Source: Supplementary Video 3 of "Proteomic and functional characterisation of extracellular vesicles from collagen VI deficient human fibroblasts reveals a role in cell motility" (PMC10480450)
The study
The authors compare the proteins in EVs released by skin fibroblasts of patients with collagen VI-related muscular dystrophy and of healthy controls, and test what these EVs do to healthy fibroblasts.

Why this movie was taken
It is one of four wound assay conditions (untreated, control EVs, EVs from two patients). Here healthy human primary fibroblasts were treated for 24 h with EVs from control fibroblasts. A silicone insert was then removed, leaving a 500 µm cell-free gap. Cells are labelled with Cell Tracker Deep Red (red); the EVs are not shown by a separate colour. It is a single tilted 3D view from Imaris: white balls should be the software spots marking tracked cells, and thin lines their tracks. The meaning of the track colours and the yellow-to-white bar is not stated. Confocal stacks of 20 sections (4.5 µm steps), 10x objective, every 10 min for 17 h. The scale bar value is not given in the text.

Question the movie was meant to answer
How do individual control fibroblasts given control EVs move over time around the gap, in speed and direction?

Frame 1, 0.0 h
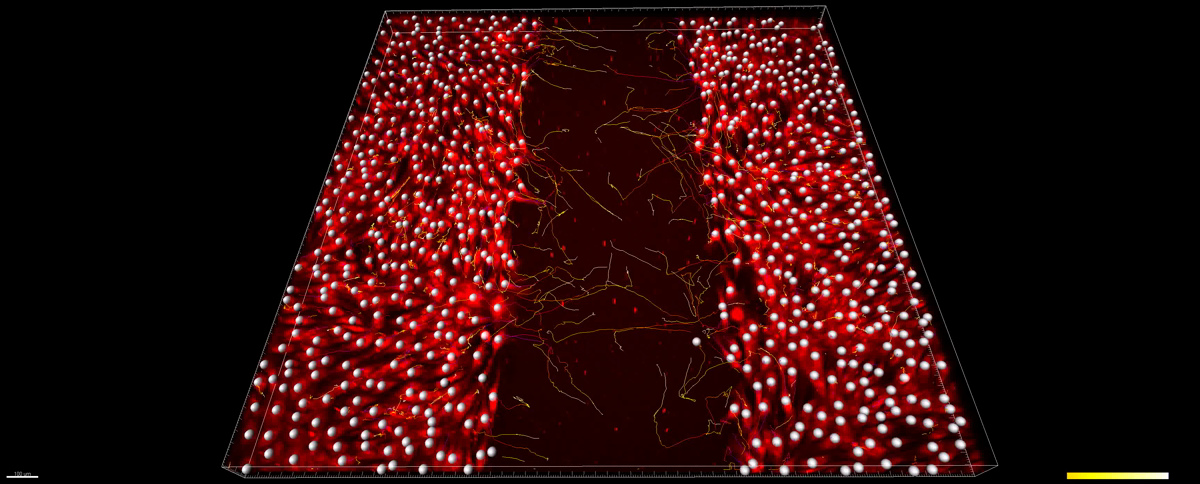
Two confluent sheets of healthy human dermal fibroblasts face each other across a gap left by the silicone insert, and almost no cell has yet entered it. Unlike a scratch, lifting an insert mostly frees space without crushing cells, so the main cue is probably the loss of neighbours on one side, which relieves contact inhibition of locomotion. Fibroblasts normally respond by extending Rac- and Arp2/3-driven lamellipodia into the space, gripping the substrate through integrin adhesions and pulling the rear forward with actomyosin. They tend to move as loosely linked individuals, so speed and persistence can differ from cell to cell. The 24 h of control-fibroblast EVs could have altered adhesion, matrix or motility programmes beforehand; this condition alone cannot show whether they did.

Cell Tracker fills the cytoplasm and shows elongated, closely packed cells in locally aligned streams. Many margin cells lie along the border, probably shaped by the insert wall, rather than pointing into the gap. One margin is looser, with bare patches and a bright, rounded cell that may be poorly spread or detaching. A single tracked spot sits just beyond it. The paths already crossing the empty gap must belong to later time points, so they are not evidence of migration yet.

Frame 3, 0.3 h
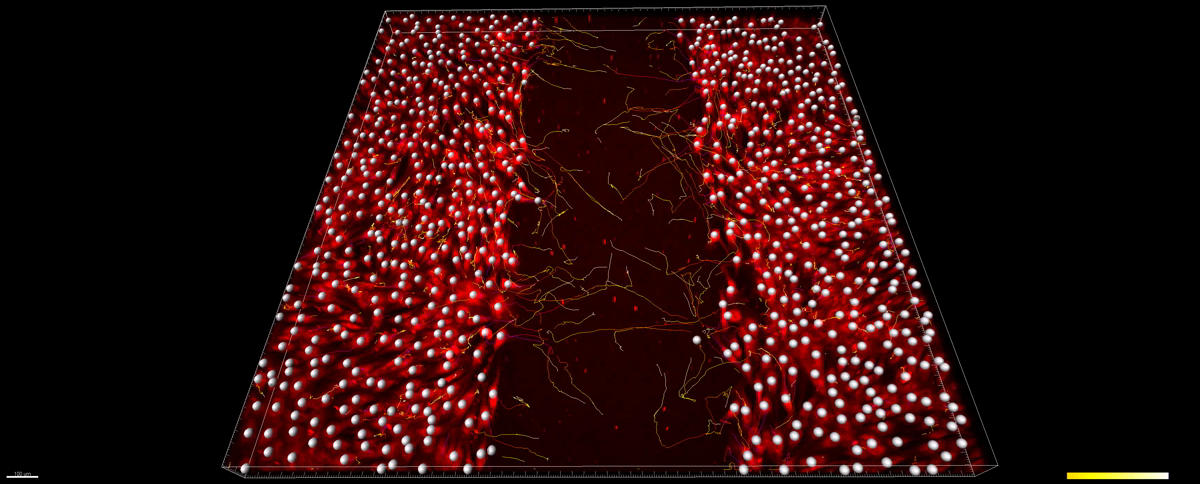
The two fibroblast sheets have barely moved in the first 20 minutes: the border cells still lie along the gap edge and the streams behind them keep their alignment. That is expected, because dermal fibroblasts typically crawl at a few tens of micrometres per hour (27 µm/h on average in one gap assay, PMC7529912), so even an active cell would shift by less than its own length. The margin cells are probably still polarising, building lamellipodia and new integrin adhesions, but such fine protrusions are not resolved here.

One cell on the more compact margin now carries a tracking spot at its tip in the gap. Its cytoplasm already reached there at the start, so this is mostly new detection rather than a crossing. On the looser margin, the bright, rounded cell is still in place at 20 minutes, somewhat dimmer and with a tracking spot now beside it. It has therefore not detached so far; it may be a poorly spread cell that is losing Cell Tracker signal or settling into the layer. The isolated spot beyond that margin has stayed put.

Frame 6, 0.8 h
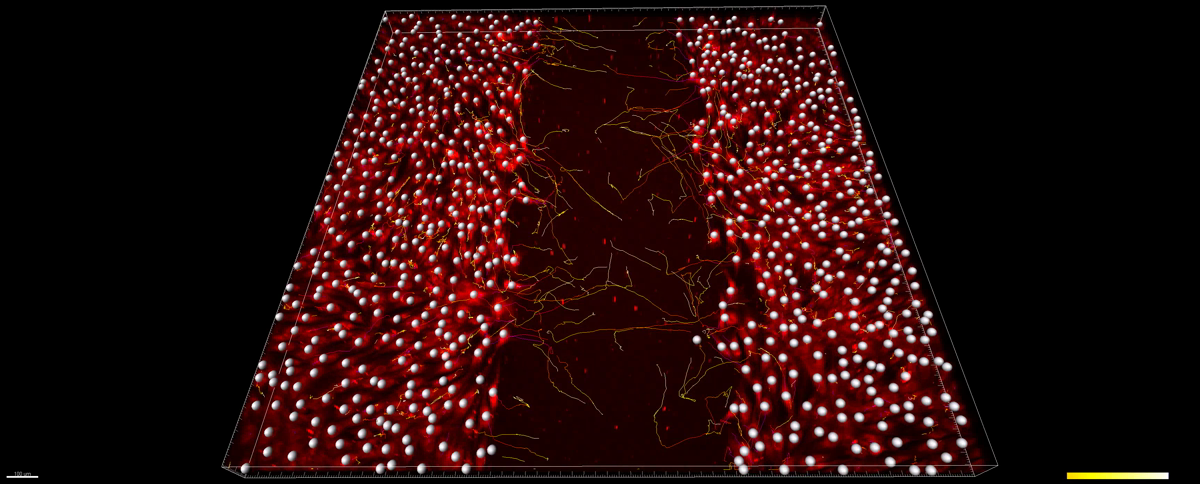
The fibroblasts are still in the slow lag before gap entry: over this half hour neither margin advances as a whole, and the bare strip stays empty apart from the isolated spot beyond the looser margin, which has not moved. Behind the borders, cells keep their neighbours and stream alignment, with most spots shifting by only a fraction of a cell length. Crowded fibroblasts are probably held by contacts on all sides, while margin cells must still turn their protrusive front from along the border toward the free space.

On the compact margin, the spot at the tip of the cell that reaches into the gap has disappeared by 0.8 h, but a second spot moves about 20 µm along the same process toward that tip. Detection there is intermittent, yet the steady shift suggests that the cell body has begun to follow its extended front. The rounded cell on the looser margin fades where it stands, faster than its neighbours, without leaving. Cell Tracker dims broadly across both sheets without matching cell loss, so bleaching or a focus change is likelier than a physiological response. Any effect of the control EVs on motility is not yet readable.

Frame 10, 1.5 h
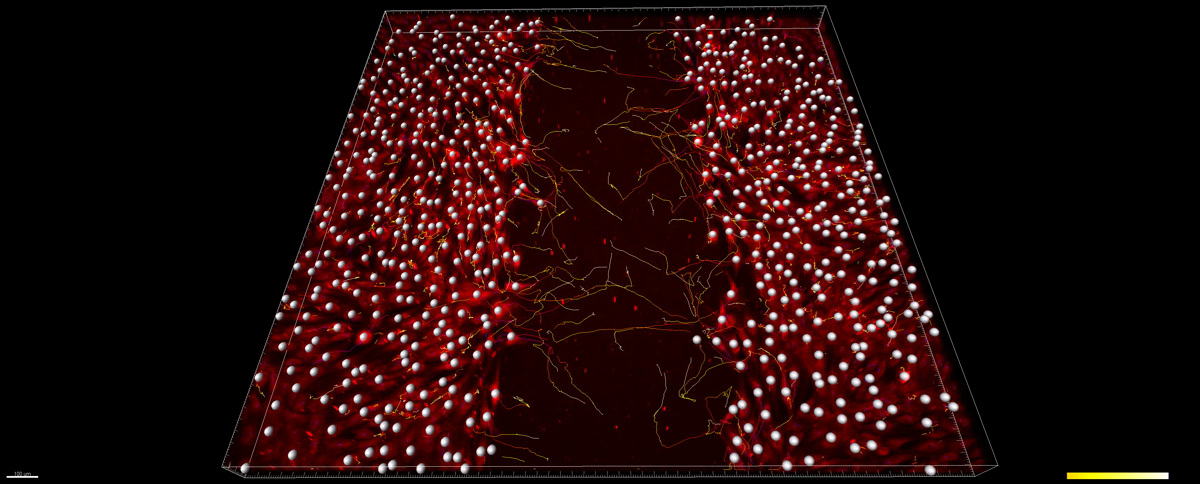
The first fibroblasts begin to leave the border, one at a time rather than as an advancing sheet. On the compact margin, a tracked body about halfway along moves out by roughly 35 µm, travelling along a process that already reached into the gap at the start, so here the front was extended before the body followed. Opposite, on the looser margin, a cell creeps toward the gap in small steps at each time point, by perhaps 10–15 µm in total. Such steady, one-way displacement suggests these cells have polarised toward free space, probably with Rac-driven protrusion gaining purchase before actomyosin draws the body forward. Most border cells still hold their places or shift along the edge, so the release is staggered, perhaps because neighbour contacts and starting orientation differ.

Behind them, the streams stay aligned and cells mostly jostle in place. Cell Tracker keeps dimming, and spots drop out in the fading outer regions, which probably reflects lost detection rather than cell loss. The isolated spot beyond the looser margin remains still, so it may be a poorly motile cell or not a cell.

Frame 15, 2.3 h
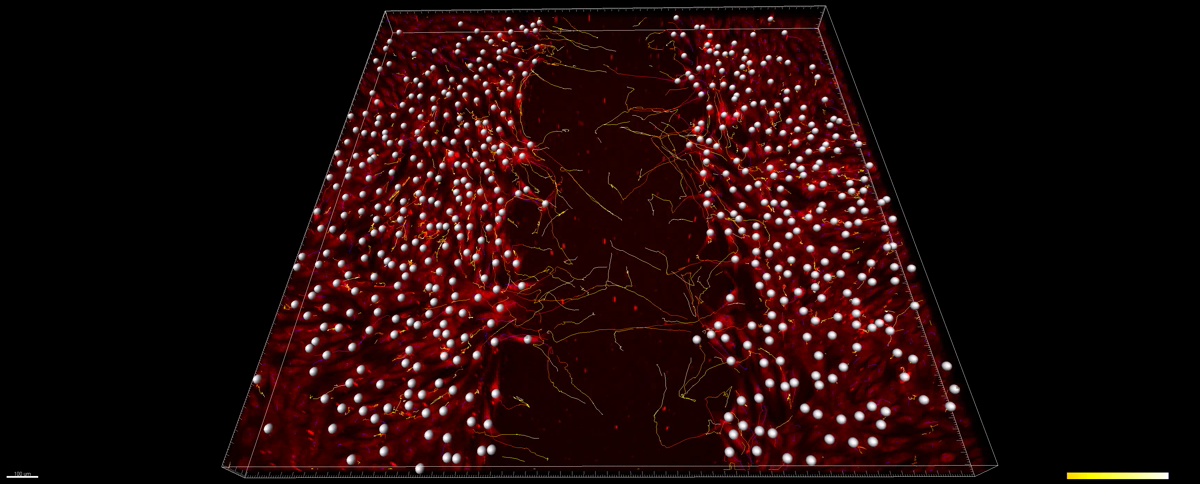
Gap entry stays a matter of single fibroblasts, and the clearest new leaver is on the compact margin. There, an elongated border cell toward the near end of the gap advances little at first, then moves out over the last half hour, covering roughly 35 µm in all. This slow-then-faster pattern probably means its leading protrusion had to gain integrin grip before actomyosin could pull the body forward and release the rear, although the adhesions themselves are not visible.

The halfway leader seen earlier advances only about another 10 µm. Early release therefore does not guarantee sustained speed, perhaps because rear attachments or neighbours still hold the cell. On the looser margin, the creeping cell keeps its small steps, by about 15 µm, and a cell toward the far end moves out by about 30 µm, so both edges are now releasing cells. Most of the border has not advanced, and the cells behind mainly jostle within their aligned streams. Spots keep disappearing where Cell Tracker is faintest, still best read as lost detection. The isolated spot remains fixed.

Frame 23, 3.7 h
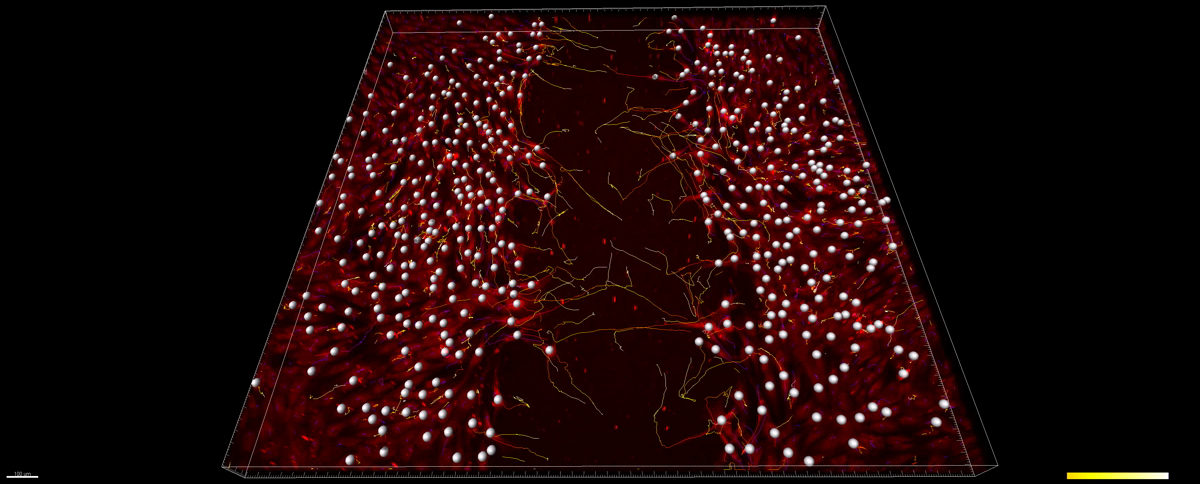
Gap entry is spreading to the looser margin while the early leaders slow, so release and sustained travel look like separate steps. The near-end leaver on the compact margin covers roughly 50 µm, fastest in the first half hour, then slowing and veering along the gap. Its cytoplasm trails back toward the border, so rear adhesions or neighbour contacts probably hold it as actomyosin pulls. The halfway leader has practically stalled.

Opposite, at least two cells at the far end and upper third step out by several tens of micrometres, most clearly late in the interval. Nearer the viewer, a bright tapered process now points into the gap, suggesting a fibroblast that has turned its front toward free space before its body follows.

Most border cells hold position and the interior streams keep their alignment, so the sheets are not advancing as a front. The isolated spot remains almost fixed. Without the other conditions, none of this can be credited to the control EVs.

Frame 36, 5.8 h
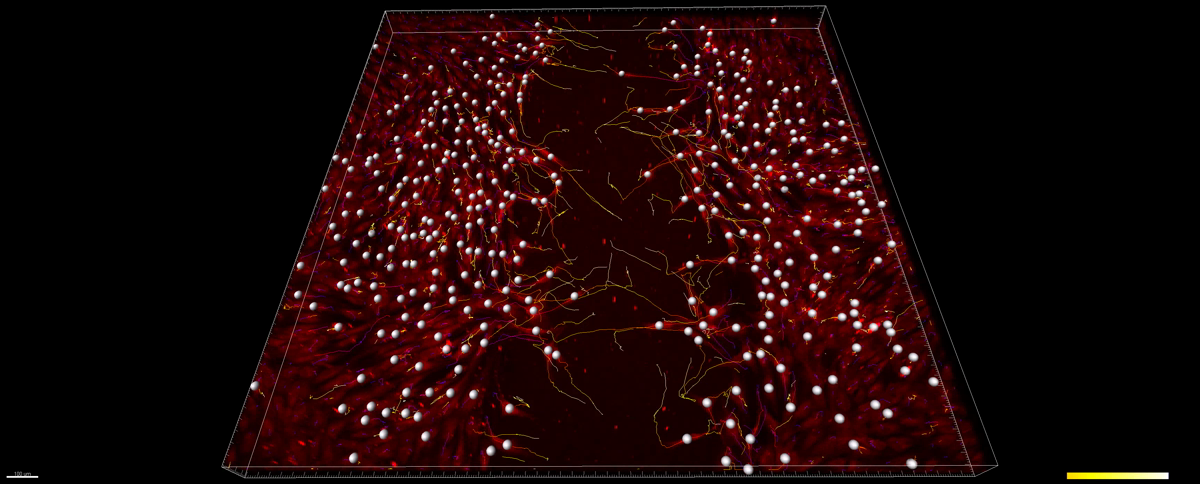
The looser margin now leads, as several of its fibroblasts settle into sustained, directed crawling, while the compact margin also keeps releasing cells. In the tapered process that pointed into the gap, a tracked body appears at about 4.0 h and advances roughly 65 µm along it by 5.8 h, fastest early on. This supports the earlier reading that the front polarised first; integrin adhesions along the process probably give actomyosin something to pull the body against. Farther along this margin, at least four other cells advance by roughly 50–95 µm at fairly steady rates, the fastest at just over 40 µm/h. A latecomer at the near end leaves only in about the last hour.

On the compact margin, the near-end leaver and halfway leader have practically stalled, but others leave soon after them. One body follows a process that already points inward, covering about 50 µm in 40 minutes and then slowing; another crawls roughly 60 µm in little over an hour and draws up beside the stalled near-end leaver. Leadership therefore changes hands. About 16 cells from the looser side lie more than 50 µm inside the gap, against about 10 from the compact side. The looser edge may release cells more easily because fewer neighbours hold them, but this is a guess. Leaders leave bare substrate between and behind them, so followers are not closing ranks as a sheet. Deeper cells still mostly jostle in their streams.

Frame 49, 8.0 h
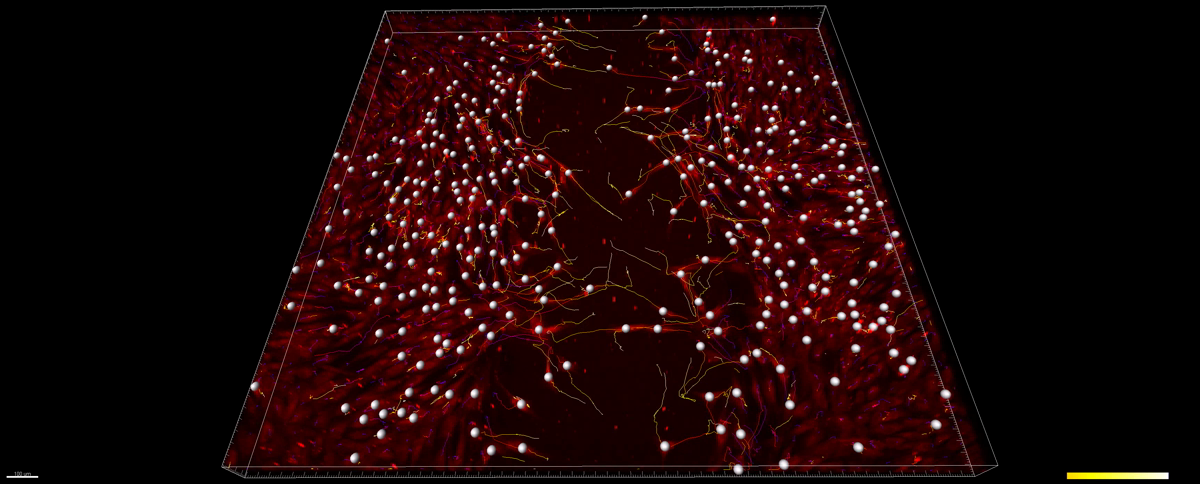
Invasion is turning from lone leaders into short files, with fibroblasts following one another along the same paths. On the looser margin, the near leader crawls steadily for another 65 µm or so, about 30 µm/h. A second tracked body keeps pace behind it in one continuous Cell Tracker strand, though the two spots could mark one very long cell. If they are two, the follower may be using contact with the leader or matrix it left behind; neither is visible. This qualifies the earlier note that followers were not closing ranks: some now trail leaders, but not as a sheet.

Farther along, another cell crawls obliquely inward and slows late, its long tail still reaching the border.

On the compact margin, the advanced mid-gap cell gains perhaps 30–35 µm, while a near-end cell travels mainly along the gap. Cells farther along do the same on both sides, one on the looser edge by nearly 100 µm toward the far end. Free space therefore does not give every cell the same heading. Bare substrate still separates the margins.

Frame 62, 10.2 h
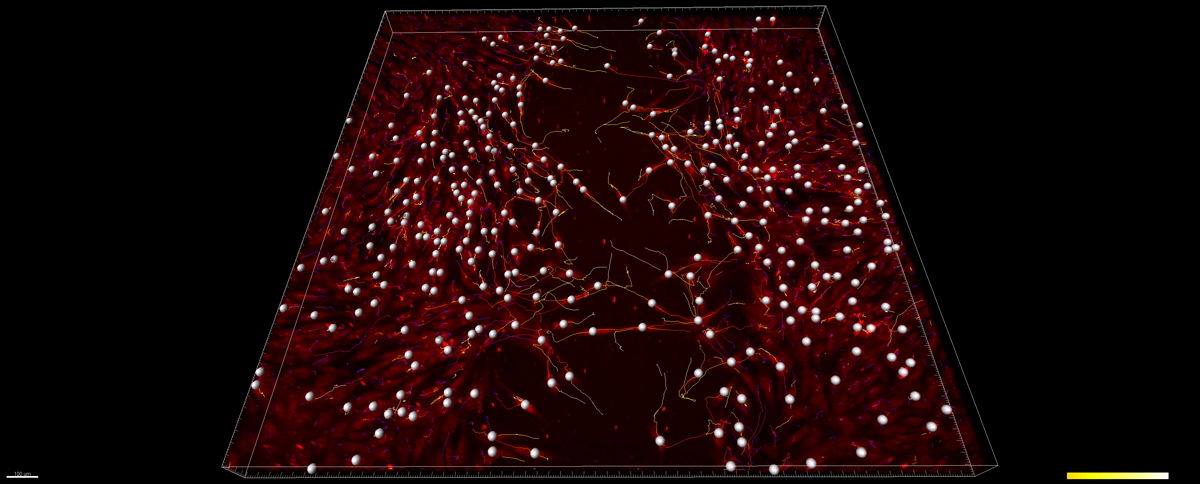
Following is becoming a common mode of gap entry, but the fibroblasts in a file keep their own speeds. In the near strand from the looser margin, the leader crawls steadily for about another 65 µm and passes mid-gap, while its partner covers under half that. Their widening separation favours two cells over one long one, and shows that the follower no longer keeps pace as noted before.

From the compact margin the opposite happens: the mid-gap leader nearly stalls while a cell behind it advances roughly 55 µm and closes in. Farther along, another pair moves inward together. Followers probably use contact with the leader, or matrix and alignment it left behind, rather than being towed.

Entry can also be reversed. One advanced looser-margin cell turns after about 8.5 h and crawls some 90 µm back toward its own side and along the gap, with no opposing cell near it, so it probably lost or reset its front without a collision. The isolated spot, still for nearly 8 h, now travels about 50 µm, mainly along the gap and with a Cell Tracker process ahead of it. It marks a crawling cell by then, although a speck stays behind at its old place, so the label may first have sat on debris.

Near the looser edge, one spot gives way to two that draw apart. Without clear mitotic rounding, overlapping cells separating is likelier than division. Cells from opposite margins are converging, but no tracked bodies have met.

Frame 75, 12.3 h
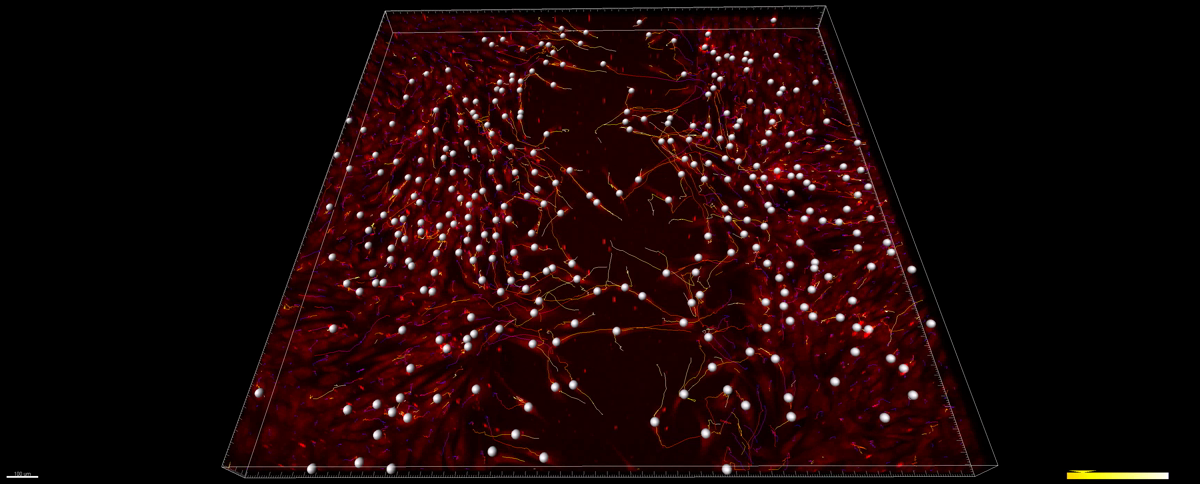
The gap is now being bridged at single points, as fibroblasts from opposite margins come face to face. The near-strand leader from the looser margin crawls another 75 µm or so, to within about 50 µm of the foremost compact-side cell, slowing only in the last steps. Its follower covers roughly 55 µm, so the two keep drawing apart. Farther in, the compact-margin leader that had nearly stalled regains speed, mostly after 11.3 h, and covers about 55 µm, so its stop was a pause. Its follower keeps pace, which could reflect guidance along the same path or renewed traction in both cells.

That leader now sits only about 40 µm from a slow cell coming the other way, close enough for their processes to touch, though junctions cannot be seen. In other fibroblast cultures such contact often paralyses ruffling and contracts the leading edge (PMC4761371); neither leader has clearly turned yet. The late-starting cell near the looser margin, first marked by the isolated spot, advances about 50 µm, then stops around 12.0 h while still facing free space, so contact is not the only brake. Much of the gap remains bare.

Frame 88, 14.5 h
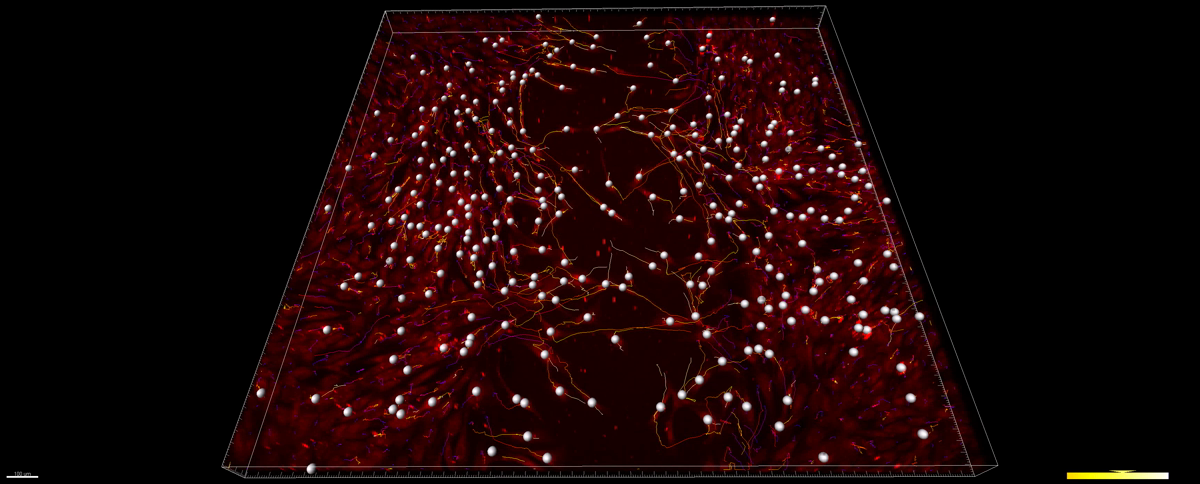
The gap is now shaped by encounters between fibroblasts as well as by entry. At the mid-gap meeting point, the slow cell from the looser margin keeps coming and is within about 15 µm of the compact-margin leader by 13.7 h. Instead of both halting, the incoming cell appears to slip past, while the leader veers away along the gap; spot identities could have swapped when so close. The leader's follower advances about 20 µm, then stalls. This fits contact inhibition of locomotion, in which local loss of Rac-driven protrusion lets another side of the cell take over, though no lamellipodia are resolved.

In the near strand, the leader slows beside the foremost compact-side cells, but its former follower also practically stalls in open space, so crowding cannot explain every stop. A third cell continues behind it along the same path, by roughly 30 µm.

Elsewhere, near-end compact-margin cells crawl obliquely inward, and farther toward the far end a looser-margin cell advances about 80 µm toward an oncoming one. Bridges are multiplying, but broad bare areas remain.

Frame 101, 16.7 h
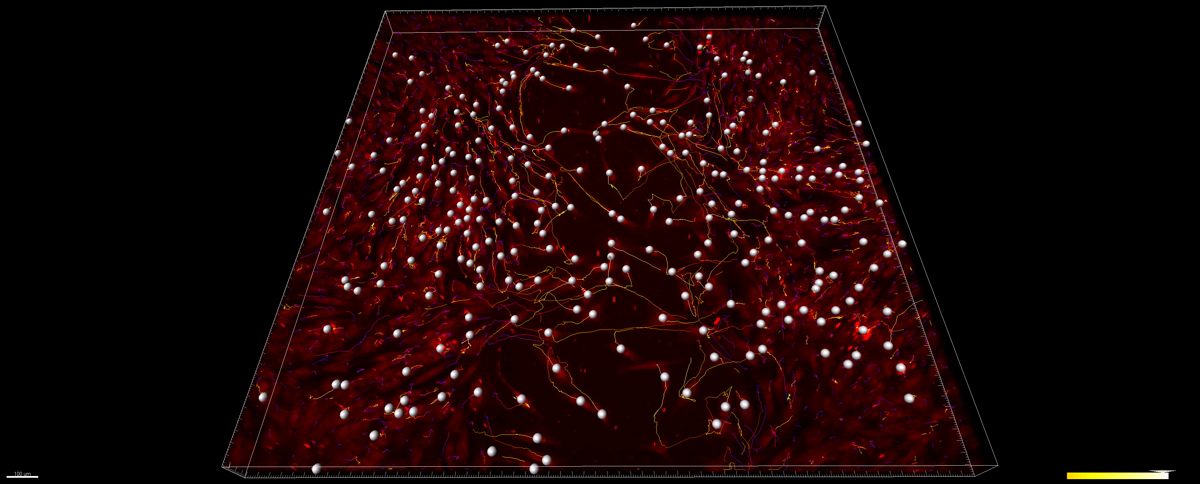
The fibroblasts are still filling the gap as individuals and files, with contact now redirecting some of them. Near mid-gap, a looser-margin cell crawls steadily across by roughly 100 µm. A compact-margin cell hardly moves until about 15.2 h, then turns to travel along the gap, its Cell Tracker strand aligned that way, and ends beside the newcomer. A turn in such company fits contact inhibition of locomotion, in which the cell probably re-polarises protrusion toward a freer side, though contact guidance by neighbours is possible.

In a near-end file from the compact margin, the second cell covers about 45 µm and gains on its slower leader. The old near-strand cells stay almost stalled.

At the looser near end, one spot becomes two that separate quickly, then slowly; one is later lost beside a long, faint cell. Division, overlap or re-detection could explain this.

After nearly 17 h, bridges connect the margins but closure is incomplete. Crediting control EVs needs the untreated comparison.

